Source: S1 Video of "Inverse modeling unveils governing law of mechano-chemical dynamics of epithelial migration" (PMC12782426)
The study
The authors re-analyse live imaging of cultured MDCK (dog kidney) epithelial sheets, first published by Aoki et al. (2017). They track single cells, measure ERK kinase activity and local cell density, and use machine learning to infer how chemical and mechanical cues relate to each cell's acceleration.

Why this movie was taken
It shows the wound-healing recording that supplies the data. A confluent MDCK monolayer was scratched on the right side and filmed by time-lapse microscopy. The cells express a FRET biosensor for ERK activity that is confined to the nucleus, so nuclei are seen and the cytosol is not. Colour gives the FRET readout: red is high ERK activity, blue is low. Single panel; the cell-free area is at the right in the first frame. The paper gives an imaging interval of 2 min; no clock or scale bar is visible in the frames supplied, and total duration and scale are not stated for this movie. Many file frames are repeats.

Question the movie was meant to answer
How do cell positions and ERK activity change across the sheet, near to and far from the wound, after scratching?

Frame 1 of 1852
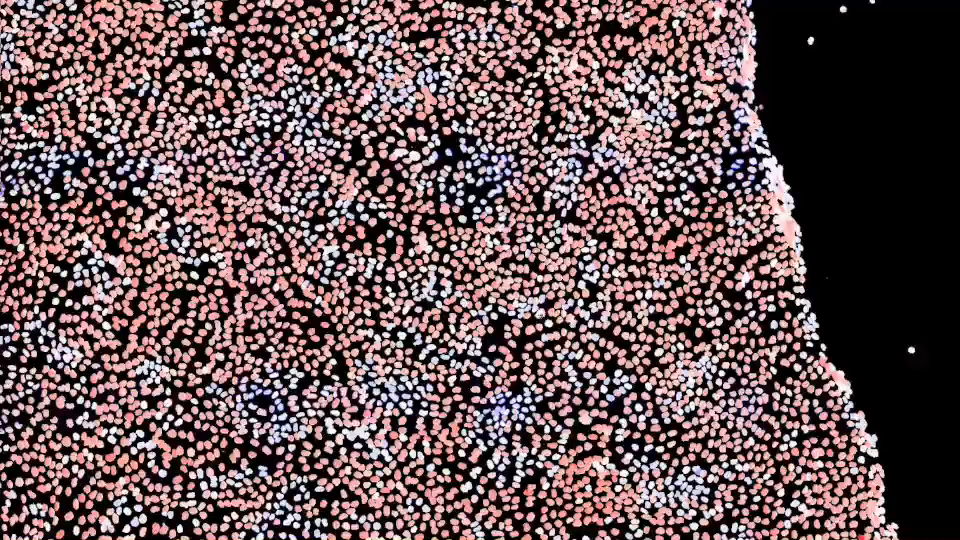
This is an MDCK sheet, a kidney epithelium whose cells are joined by cadherin-based junctions, so a pull on one cell is felt by its neighbours. In other work on MDCK wounds, cells at the free edge crawl into the gap and stretch the cells behind them. Stretch favours EGF receptor signalling through Ras, Raf and MEK to ERK, and ERK in turn promotes actomyosin contraction, which pulls on the next row. Repeated cell by cell, this loop sends multiple ERK waves from leaders to followers [PMC8548211]. The nuclear FRET sensor reports the balance between ERK phosphorylating it and phosphatases reversing this, and the nuclei also give cell position and density. The recording tests how those cues relate to movement near the wound and deep in the sheet.

Here the sheet is freshly cut and has not visibly begun to close the gap. Nuclei crowd and overlap along a sharp margin, probably where the scratch pushed cells together or damaged them, and only a few stray cells or fragments lie beyond. ERK activity is fairly high in most cells, with smaller groups of low-activity neighbours between them. The darkest low patches, including one at the margin, sit on a regular grid and are probably overlaps between image tiles rather than inactive cells. No band parallel to the wound is evident, so activity is not yet organised by the edge.

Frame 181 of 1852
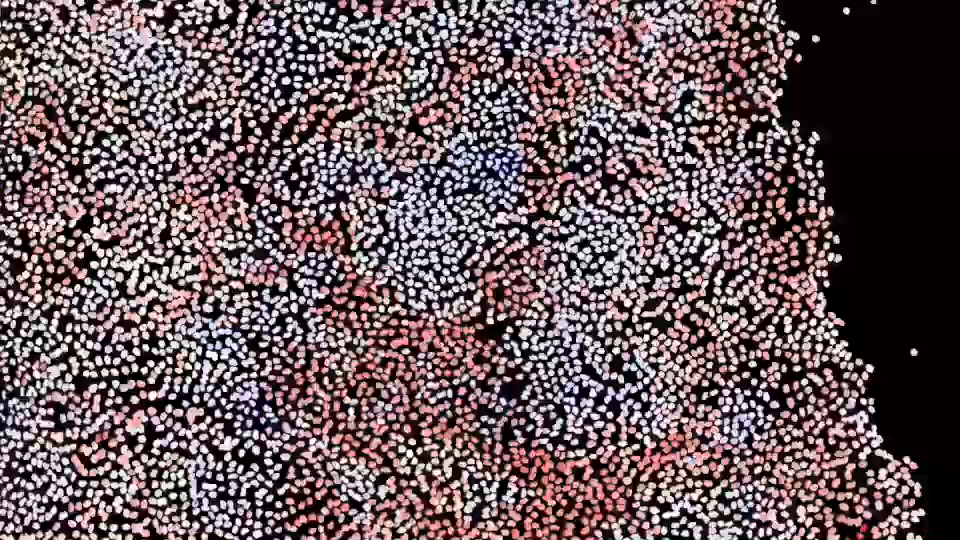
The epithelium has begun to close the wound. Marginal cells have advanced by a few nuclear widths, while the isolated cells or debris beyond have barely moved, so the sheet is migrating rather than the field drifting. Only the rows nearest the margin are moving; deeper cells are still in place. The crowded rim has loosened into separate nuclei and the straight edge has become scalloped, as some groups advance further than others. Those cells are probably crawling on lamellipodia, which a nuclear sensor cannot show, and pulling on followers through their junctions.

ERK activity rose slightly at first, fell across the whole sheet by about frame 50, and rebounded by about frame 95 before breaking into larger domains. Cells near and far from the wound fell and recovered together, so this was probably an acute response to scratching or handling, or a change in imaging, and not a signal relayed from the edge. A broad high-ERK domain now occupies the deep sheet beside a low-ERK one, suggesting that neighbours share activity, probably through EGFR ligands and tension. Activity near the edge remains uneven, and I cannot trace a continuous wave from the wound yet.

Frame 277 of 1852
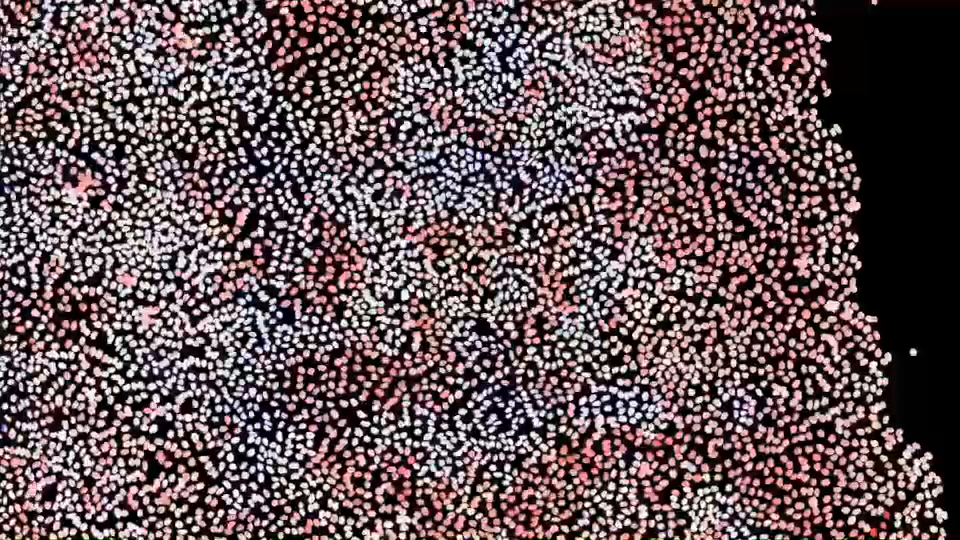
The wound margin has now begun to organise ERK activity. Low-ERK cells behind the leading rows have mostly switched to high activity, joining the patchy active cells at the edge into a band many cells deep along almost the whole margin. Deeper cells also became more active midway through the interval, but most fell back while the marginal band persisted and widened inward. The deep rise is therefore a transient pulse, whereas edge cells sustain their signalling. Because both regions rose at overlapping times, this is not yet clean evidence of one wave travelling from the wound.

The front has advanced further, and nuclei in the active band have moved apart, so these cells are spreading as well as moving. That fits the idea that leaders stretch their followers and stretch sustains EGFR–ERK signalling, although release from crowding or ligand from edge cells could contribute. A small low patch inside the band stays in place as nuclei move through it, so it is probably a tile overlap and not a group of inactive cells.

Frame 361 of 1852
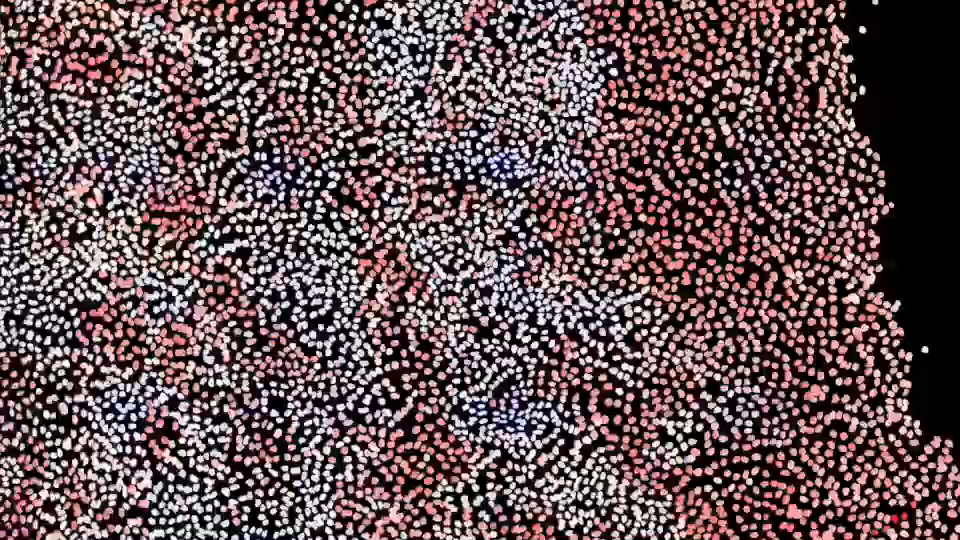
The ERK-active zone is now extending into the sheet while its cells move the opposite way, toward the wound. Along the upper and middle margin, its inner boundary has moved back by several nuclear widths, recruiting cells that were low before, as the front advanced by about three. Activity must therefore be passing from cell to cell rather than being carried by migrating cells. The strongest activity now lies in the inner part of the zone, with the leading rows somewhat lower. This is better evidence for spread away from the wound. The upper boundary is remarkably straight and abrupt, but it is moving and it also separates crowded from spread cells, so it is probably a real front of activation.

Nuclei in the zone are more widely spaced than those behind it, as expected if stretch sustains EGFR–ERK signalling, but spacing alone cannot show that stretch came first. Crowded cells just ahead of the zone crept slightly away from the wound, as if pushed or drawn from deeper in the sheet, so the boundary rows were being pulled apart. Lower down, cells behind the zone fell to low activity. Deep cells pulsed and subsided locally, apparently independently of the edge.

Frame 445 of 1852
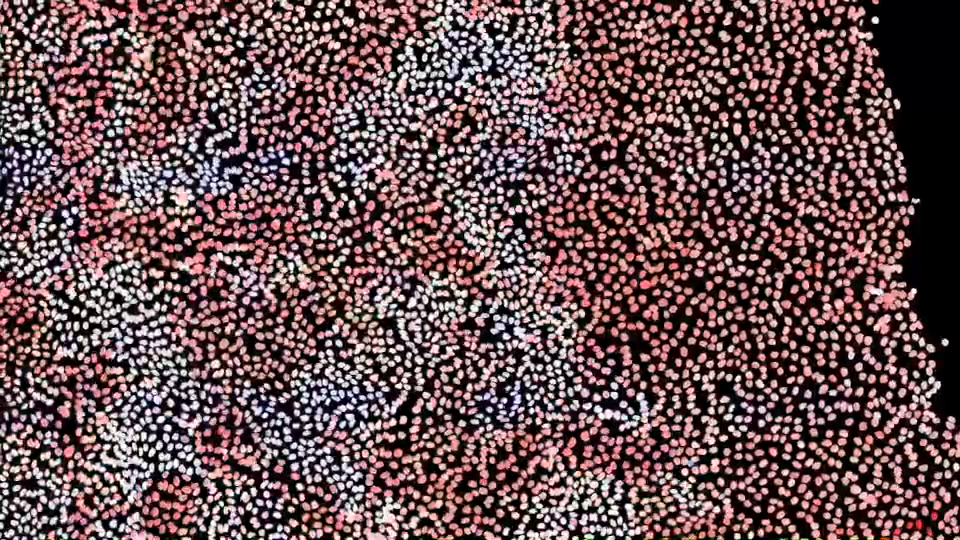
The ERK-active zone keeps widening away from the wound while its cells keep closing it. The front has advanced by another three or four nuclear widths. Over the same interval the zone's inner boundary has moved back by about four in the upper sheet and more lower down, where a low-ERK projection has mostly switched on. Each newly active row was once behind the boundary, so the signal is relayed, probably by active cells contracting and stretching the next row. The rows nearest the wound remain moderately active rather than shutting off, so this is a spreading plateau, not yet a narrow travelling pulse.

Deeper cells also switched on in separate domains, some now meeting the zone from behind, so not all activation starts at the edge.

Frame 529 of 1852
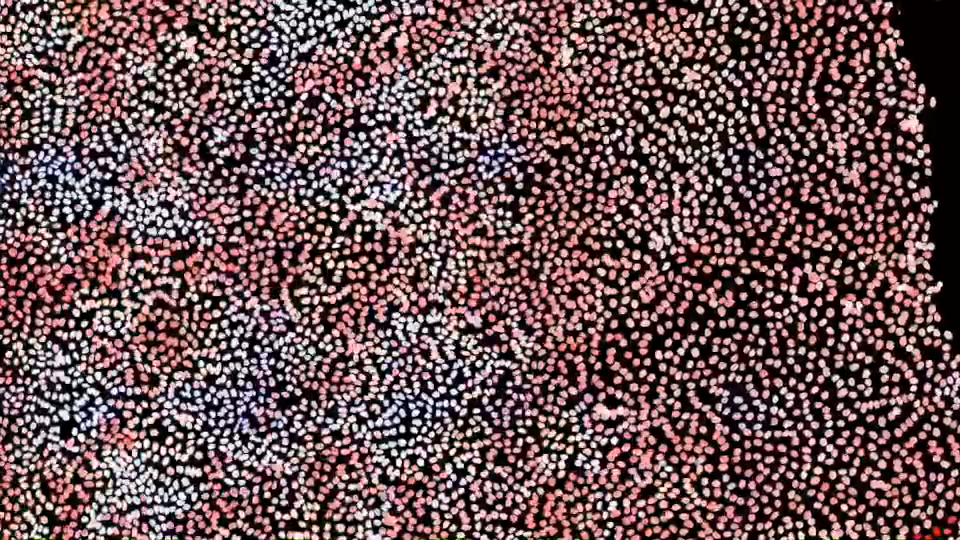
ERK activity is beginning to look like a retreating band rather than a plateau. In the inner part of the active zone, cells that were strongly active have dimmed, most clearly in the upper and middle sheet, while many low-ERK cells just behind it have switched on. Higher activity now lies deeper, with a moderately active strip still at the wound margin. The dimming is gradual and partial, so this weakens my plateau description without establishing a clean wave. Negative feedback from ERK onto Raf or upstream regulators, phosphatases, or relaxing stretch could each lower activity after the peak.

The leading cells have advanced by another three or so nuclear widths, and nuclei near them remain widely spaced even where ERK has fallen. Spacing alone therefore does not set activity; changes in stretch may matter more. The crowded cells just ahead of the active zone again crept slightly away from the wound while cells in the zone moved toward it, so the rows about to switch on were being pulled apart.

Deep domains also faded and then re-emerged in different places, consistent with local pulsing. Part of the upper boundary now lies along a tile overlap, so its exact position there is uncertain.

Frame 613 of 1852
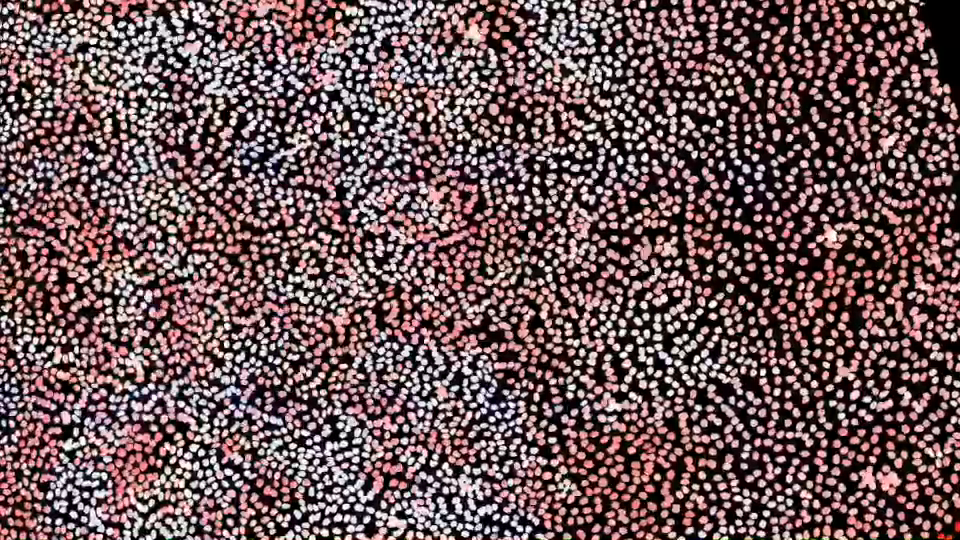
The broad ERK-active zone is breaking up as its middle subsides. Over the upper and middle sheet, cells several rows behind the front have dimmed to intermediate or low activity, leaving a trough between a still-active strip nearer the wound and active groups deeper in. Late in the interval, one such group switched on just behind the old inner boundary in the middle sheet, as expected if excitation is moving inward and cells behind it are recovering. The lower sheet lags, with a strongly active patch persisting, so the wave, if it is one, is uneven along the wound.

Cells near the front, at mid-height, brightened again late on. This could be the start of another pulse from the edge, but it is too brief to call.

Nuclei in the trough remain widely spaced, so ERK has probably fallen through feedback or adaptation to stretch, not recrowding. Deep domains again shifted locally. The front has advanced a few nuclear widths and mostly left the field, so closure itself can no longer be followed.

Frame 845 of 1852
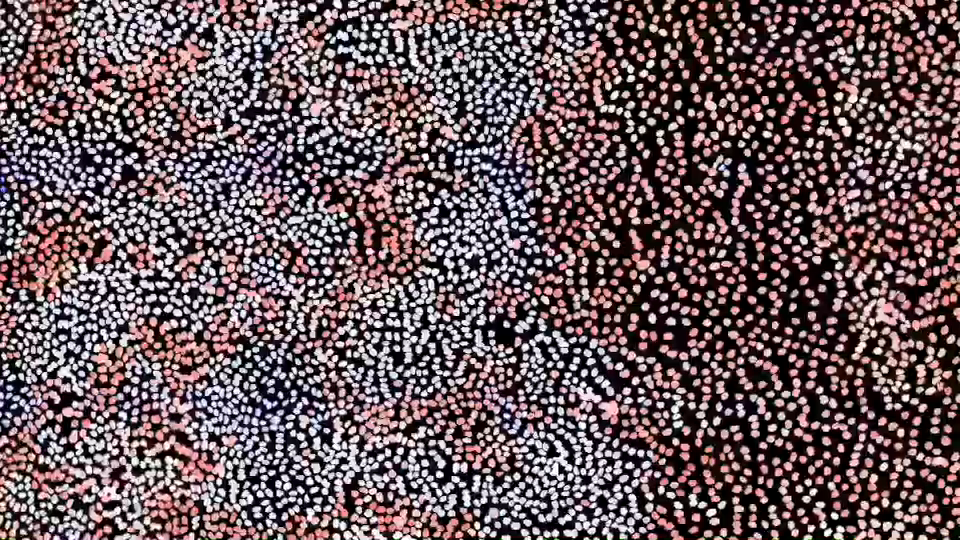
The ERK-active zone first shrank back toward the wound and then re-extended, while activity across much of the deep sheet subsided. At mid-height the first pulse reached a few more rows of the crowded sheet and then dissolved, so it did not continue inward as a coherent band. The late brightening near the front did persist. Through the middle of the interval it occupied a strip nearest the wound, with the trough behind it. In the last third, spread cells at mid-height became active again, the outer rows starting before the inner ones, and activity now reaches back to the dense sheet. This is probably a second, weaker rise from the wound side. Its last step was nearly simultaneous across many rows, so its direction is only partly readable.

In the lower sheet, the strongly active patch faded and its place was taken by crowded, low-ERK cells. Two brief rises there reached only the outer spread cells. Crowding accompanied the loss of activity here, unlike in the trough higher up.

ERK activity now changes where nuclear spacing changes: spread cells are mostly active and crowded cells mostly low. Spacing may therefore set a baseline, perhaps through tension on EGFR signalling, with pulses superimposed. The front has left the field, so the edge's own behaviour can only be inferred.

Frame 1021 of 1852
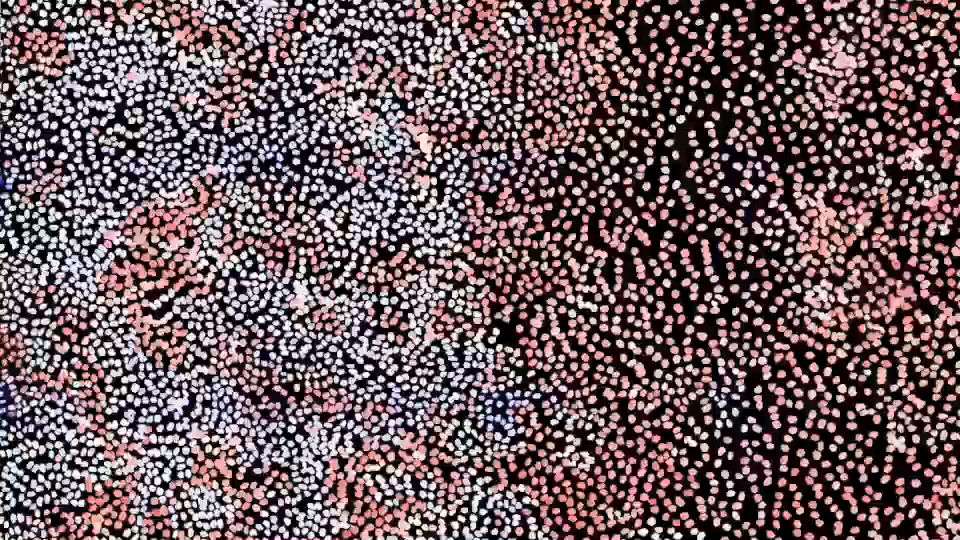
The zone of spread, ERK-active cells is again extending away from the wound, now mainly by catching up in the lower sheet. There, cells that were crowded and low have loosened over several rows and reached moderate to high activity, with a strong patch appearing late at the inner boundary. The upper and middle boundary moved back less, and mostly late. Pulling from cells ahead probably thins each row and activates EGFR–ERK signalling, but spreading and activation are too close together here to say which leads. Cells on the wound side stay moderately active, so this looks more like a widening plateau than a clean second pulse.

Nearer the wound, nuclei have gathered into local clumps, perhaps because followers move faster than cells ahead or ERK-driven contraction draws them together. One clump brightens as it compacts, so crowding does not always mean low ERK; this weakens my spacing-as-baseline idea.

Deep domains keep switching on and off locally, and a new active cluster has appeared far behind the zone, apparently unconnected to it.

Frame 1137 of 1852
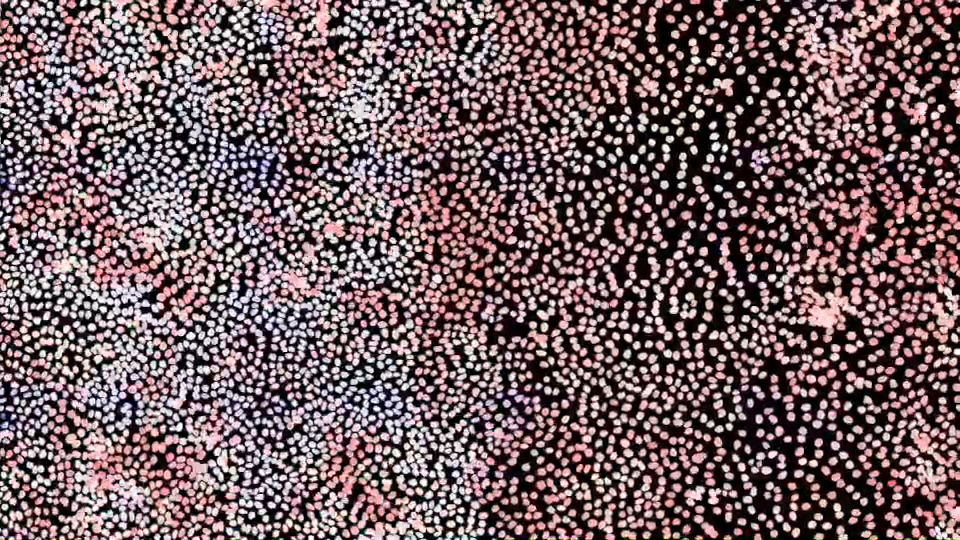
The relay of ERK activity has moved deeper, and the spread cells it passed are recovering, so the second rise again looks more like a travelling pulse than the widening plateau I described. At mid-height, groups of crowded cells just ahead of the zone switched on and merged with it, moving its inner boundary back by several rows. Meanwhile, spread cells between that crest and the wound side dimmed gradually to intermediate activity, and the strong lower patch faded. Wound-side cells stayed active, and some became stronger late, perhaps feeding another rise.

The dimmed cells remain widely spaced, which again favours feedback or adaptation to stretch over recrowding. Some groups lit up ahead of the boundary, so local firing may be recruited alongside cell-to-cell pulling.

The wound-side clumps are temporary: one loosened while another compacted, suggesting shifting local contraction or traffic. In the deep sheet, the large active cluster switched off and smaller ones appeared nearby, while low-ERK domains became more mixed.

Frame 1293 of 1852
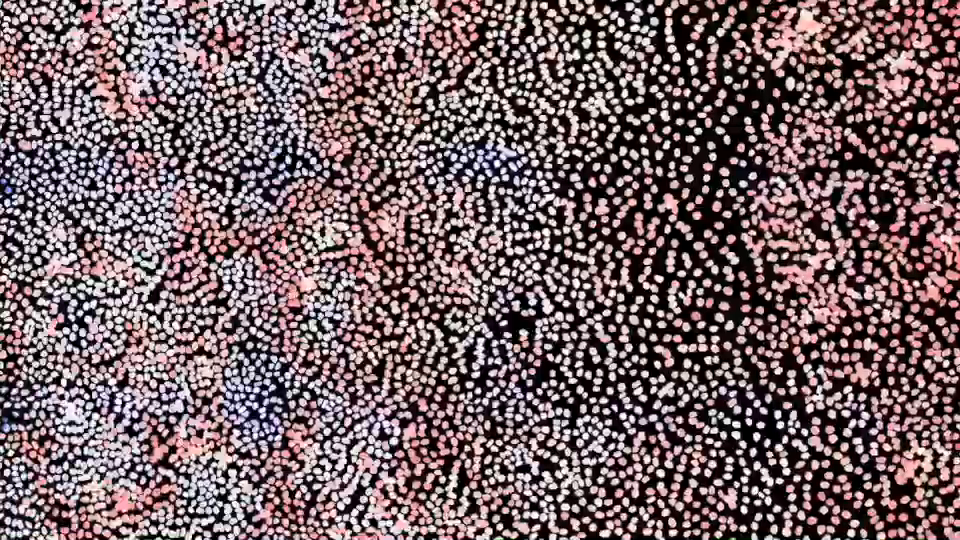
The second ERK pulse has now clearly moved inward, carrying a pulse of movement with it and leaving recovering cells behind. The active crest moved back by roughly ten nuclear widths into the sheet, and the spread cells it left on the wound side faded to intermediate activity. Rows that had been nearly still sped up toward the wound as the crest reached them, then slowed once it had passed. Rows just ahead of the crest were therefore being stretched and those just behind it slightly compressed, consistent with contraction in active cells pulling on the next row. The lower sheet followed later and less evenly. The fading cells stay fairly loose, which favours negative feedback or adaptation.

The crest is now broader and more ragged, because it has joined active groups already present in the crowded sheet. Local firing therefore probably helps carry it. Compact low patches recur at the regular spacing of the tile overlaps, so I discount them as signalling domains.

Wound-side cells remain active, with no distinct third pulse yet. Their persistent clump finally spread apart late, while another formed and loosened nearby; ERK around them stayed fairly high, so such gathering is reversible and does not by itself switch ERK off.

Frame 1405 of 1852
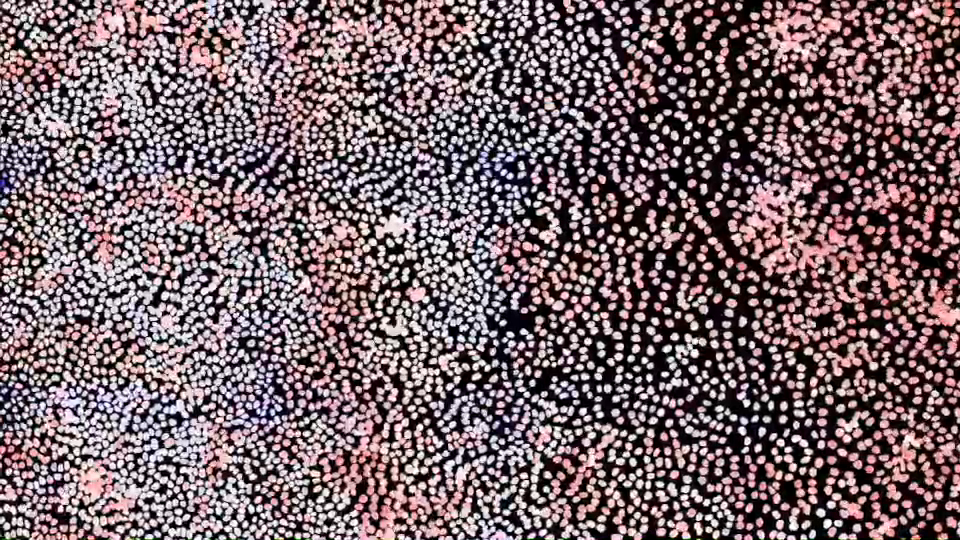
A third rise of ERK activity is probably moving inward from the wound side while the second breaks up ahead of it. At mid-height, spread cells that had recovered to intermediate activity became active again, first next to the wound-side cells and then progressively deeper, until they met the crowded sheet. Their return suggests that the refractory state left by negative feedback is temporary, so the loop of contraction, stretch and EGFR–ERK signalling can fire again. Spread cells in the upper sheet instead dimmed; those nearer the wound recovered by the end, while the inner ones stayed low. The abrupt inner limit there falls where crowded cells give way to spread ones, away from the tile overlaps, so it is probably real.

The second crest has thinned to a ragged mid-height strip, with crowded cells on its wound side fading. It lags in the lower sheet, where a strongly active patch built up. Deep domains have mostly blurred toward intermediate activity.

On the wound side, cells gathered again into a compact clump that stayed highly active. Contraction or converging traffic could gather them; either way, crowding there does not suppress ERK.

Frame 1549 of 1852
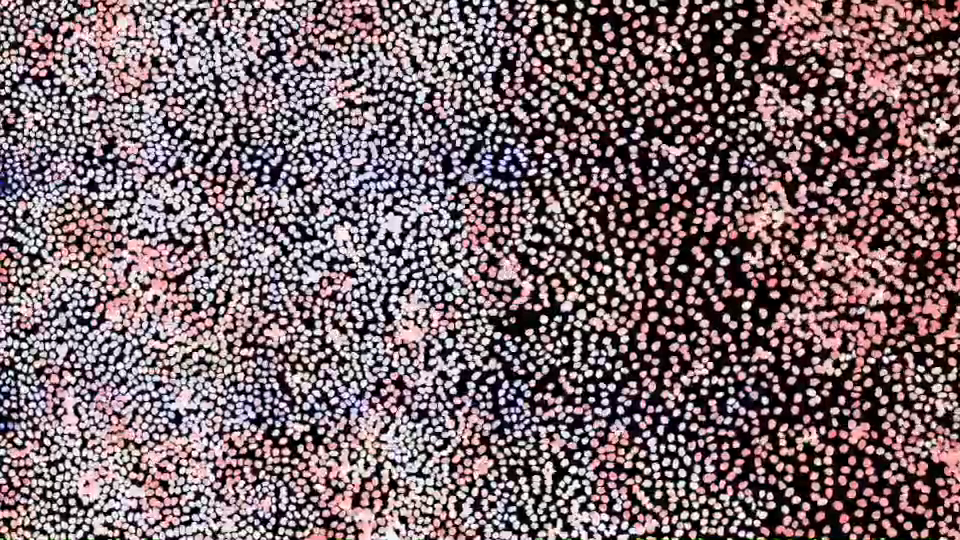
The spread cells have gone through another cycle of ERK activity, and the second pulse has largely died out in the crowded sheet. At mid-height, spread cells first dimmed to intermediate activity, then became active again late, with the upper sheet joining them, and the inner rows were already dimming at the end. Because they stayed widely spaced while dimming, recovery again points to feedback or adaptation. The return there was nearly simultaneous across many rows, although at its inner limit it spread on into a group of crowded cells.

In the lower sheet the direction is readable. A small active group moved inward by several rows and faded. Late in the interval, a narrow active band left the wound-side zone and moved inward by about ten nuclear widths, far faster than the cells drifted the other way. This is a signal relayed from row to row, probably by contraction, stretch and EGFR activation.

The ragged second crest faded early, leaving mostly low-ERK crowded cells; its lower patch broke up more slowly. A new active cluster arose much deeper, apparently independently.

The wound-side clump stayed highly active as it shrank, then dispersed and dimmed locally. Its release again favours temporary contraction or cell traffic, while the surrounding cells remain persistently active.

